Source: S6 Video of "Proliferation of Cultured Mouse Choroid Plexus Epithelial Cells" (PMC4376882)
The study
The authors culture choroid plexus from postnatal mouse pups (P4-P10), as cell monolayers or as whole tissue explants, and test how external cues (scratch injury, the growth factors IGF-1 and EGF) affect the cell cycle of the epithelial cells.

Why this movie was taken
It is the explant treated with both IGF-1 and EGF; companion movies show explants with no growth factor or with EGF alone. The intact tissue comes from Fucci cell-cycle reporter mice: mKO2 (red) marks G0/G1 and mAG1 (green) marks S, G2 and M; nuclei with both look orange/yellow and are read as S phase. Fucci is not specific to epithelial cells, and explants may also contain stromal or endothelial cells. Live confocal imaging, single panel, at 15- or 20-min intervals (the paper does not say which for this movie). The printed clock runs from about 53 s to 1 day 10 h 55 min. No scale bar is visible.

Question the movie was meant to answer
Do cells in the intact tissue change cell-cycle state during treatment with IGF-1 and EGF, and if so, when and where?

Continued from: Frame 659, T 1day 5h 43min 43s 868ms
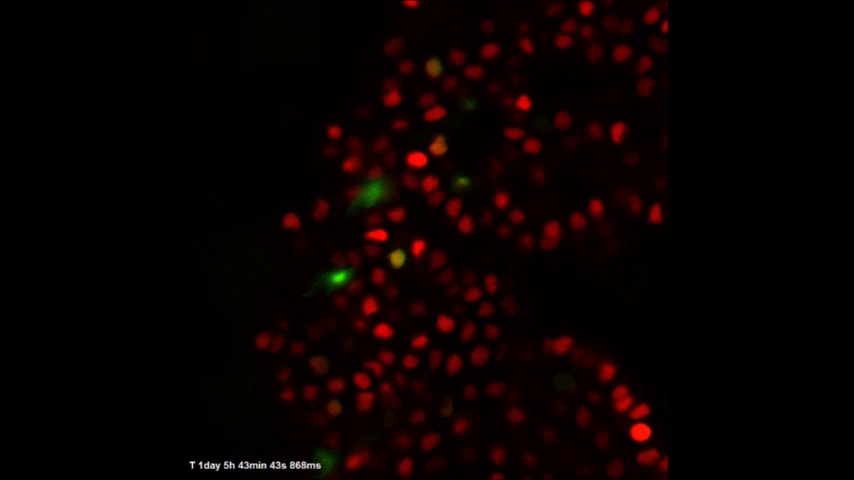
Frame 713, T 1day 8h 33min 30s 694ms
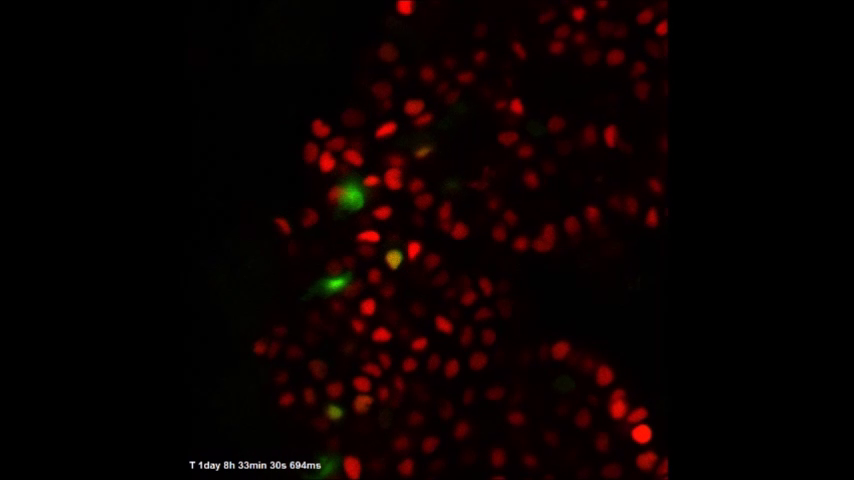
S-phase entry continues, most convincingly near the outer margin of the lower frond. One small nucleus there holds its place as geminin reporter climbs past its unchanged mKO2. A larger mKO2-positive neighbour becomes double-labelled from about 31 h, probably a new G1/S crossing.

Not every cell advances. The double-labelled nucleus near the middle frond's upper side keeps nearly the same ratio of reporters over almost three hours, so it may be progressing slowly, stalled or overlapped by an mKO2-positive neighbour. In the upper tissue, one responder loses nearly all its mAG1 by about 31 to 32 h while mKO2 stays bright. That is a selective loss of geminin reporter, which movement through focus cannot produce, and no division accompanies it; a return to a G1-like state is my best guess. Another double-labelled nucleus narrows to a sliver as neighbouring nuclei appear, probably as the fold moves.

The notched responder draws in its tapered edge and rounds up over about two hours, its mAG1 still filling a cell-sized area. No daughters appear, and this is slow for mitotic rounding, so retraction, damage or arrest is likelier. The second spread cell keeps its process, and the cell-wide patch at the lower edge persists. Most cells remain in G0/G1.

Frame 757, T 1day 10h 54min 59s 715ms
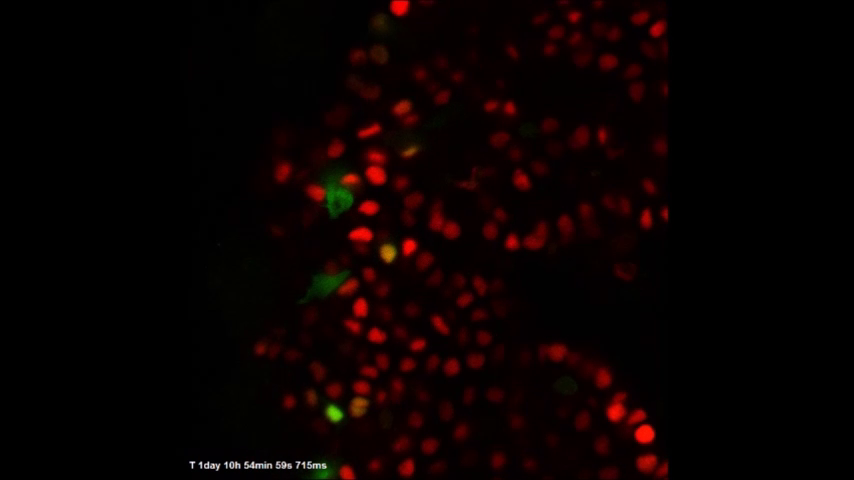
S-phase entry continues near the lower frond's outer margin. The small nucleus there becomes brightly mAG1-dominated in place, with geminin reporter about twice its mKO2. The mKO2 itself has not fallen, so this fits S phase and does not yet show Cdt1 reporter being cleared. Its neighbour gains more mAG1 and looks cleft, but it keeps mKO2, so a notch or two overlapping nuclei fits better than division. Another nucleus beside them gains a mAG1 tint. In the upper tissue, one nucleus and two dim marginal ones turn weakly double-labelled, but surrounding mKO2 nuclei fade as this edge shifts, so focus complicates these.

The second spread cell loses its bright nuclear core over about an hour as the area it fills roughly triples; most of its mAG1 is therefore redistributed, though about a fifth is also lost. The notched responder becomes irregular with a dark centre, possibly a nucleus or vacuole, so its rounding was not mitotic. A third cell-wide patch brightens at the lower edge. Reporter leakage in damaged or arrested cells is likely.

The double-labelled nucleus near the middle frond's upper side keeps both reporters after seven hours, favouring stall or overlap. By 35 h most cells remain in G0/G1, with no division resolved.

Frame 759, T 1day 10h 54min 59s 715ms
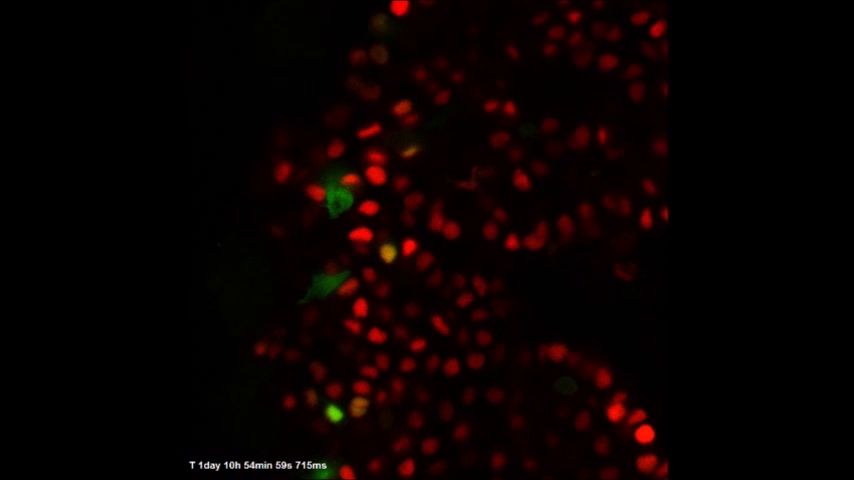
The tissue shows no further change because the printed clock does not advance: this is the same time point repeated, so unchanged nuclei here are not evidence that any cell has stalled.

The final state is a sparse, unsynchronised response. Most nuclei, including nearly all in the clear epithelial rows, retain mKO2 and remain in G0/G1. A few scattered cells carry both reporters, and the small nucleus near the lower frond's outer margin is mAG1-dominated but still has mKO2, fitting S phase. Three cells hold mAG1 throughout a cell-sized area, so the signal in them is no longer a reliable guide to cycle phase.

The best-supported events remain the nuclei followed in place as they gained mAG1, beginning at about 10 to 11 h. Several of those, including the first responder and the marginal nucleus at the field edge, have since lost it and show mKO2 alone. Whether the responders are epithelial is mostly unproven, and no completed division was resolved.

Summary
The choroid plexus epithelium secretes cerebrospinal fluid, forms the blood-CSF barrier and normally divides little after birth. To re-enter the cycle, a cell must pass the G1 checkpoint and start DNA replication. mAG1-geminin then builds up until APC/C destroys it, while SCF-Skp2 removes the original Fucci Cdt1 reporter (PMC10958192).

At the start, essentially every visible nucleus was in G0/G1. A few mAG1-tinted nuclei appeared in the loose group from about 3 h, but changing focus makes their history unclear. The first cell followed in place, inside the middle frond, gained mAG1 at about 10 to 11 h and was strongly positive by 15 h. Others followed at staggered times: from 14 to 16 h in the middle and large fronds, from about 20 to 25 h farther up, and at about 28 to 35 h near the lower outer margin. In most of them mAG1 rose without a clear fall in mKO2. Several, including the first, later lost mAG1 and kept mKO2 without a visible division. From about 25 h, three cells held mAG1 throughout the cell. At 35 h most nuclei, including nearly all in the clear epithelial rows, remained in G0/G1.

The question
Yes, in a few scattered cells and unsynchronised. Nuclei gain geminin reporter in place, which fits passage through G1/S; progression to G2 is less certain because mKO2 usually persists, and no division was resolved. The clearest rises run from 10 to 19 h and 14 to 23 h in the middle frond, and from 28 to 35 h near the lower outer margin. One responder lies in the large frond's marginal row and is probably epithelial; the identity of the others is unproven. The companion movies support a growth factor effect. At one detection level, the untreated explant shows no mAG1-positive nucleus over 35 h, EGF alone shows at most four at a time from about 19 h, and IGF-1 plus EGF shows about five to nine at a time after 16 h, among roughly 150 to 260 mKO2 nuclei per field. Each condition is one field, and display settings may differ.

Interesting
1. Several nuclei gained mAG1 and then lost it while mKO2 stayed. The marginal nucleus at the field edge peaked at 20 to 22 h and was back to mKO2 alone by about 27 h; an upper-tissue nucleus did the same between 22 and 32 h; the first responder declined from 19 to 28 h. Focus cannot remove one reporter selectively. APC/C-Cdh1 may have come back on without mitosis, as an aborted G1/S step or exit from G2, but an overlapping nucleus or a missed division is not excluded. Test with EdU, DNA content and 3D tracking.

2. Two mAG1-positive cells lost nuclear confinement of the reporter, and a third cell-wide patch appeared at the lower edge. In the notched cell the lit area grew about threefold while total mAG1 stayed nearly constant, so the reporter was redistributed. Membrane damage or prolonged arrest could explain this; the cause is unknown. Test with a lamin marker, a viability dye, phospho-histone H3 and stromal and macrophage markers.

3. The very dim mAG1-tinted nucleus in the large frond is one object, followed continuously from about 9 h to 35 h at almost constant brightness. It is not part of the timed response. An arrested cell or autofluorescence could explain it. Test with a spectral scan and EdU.

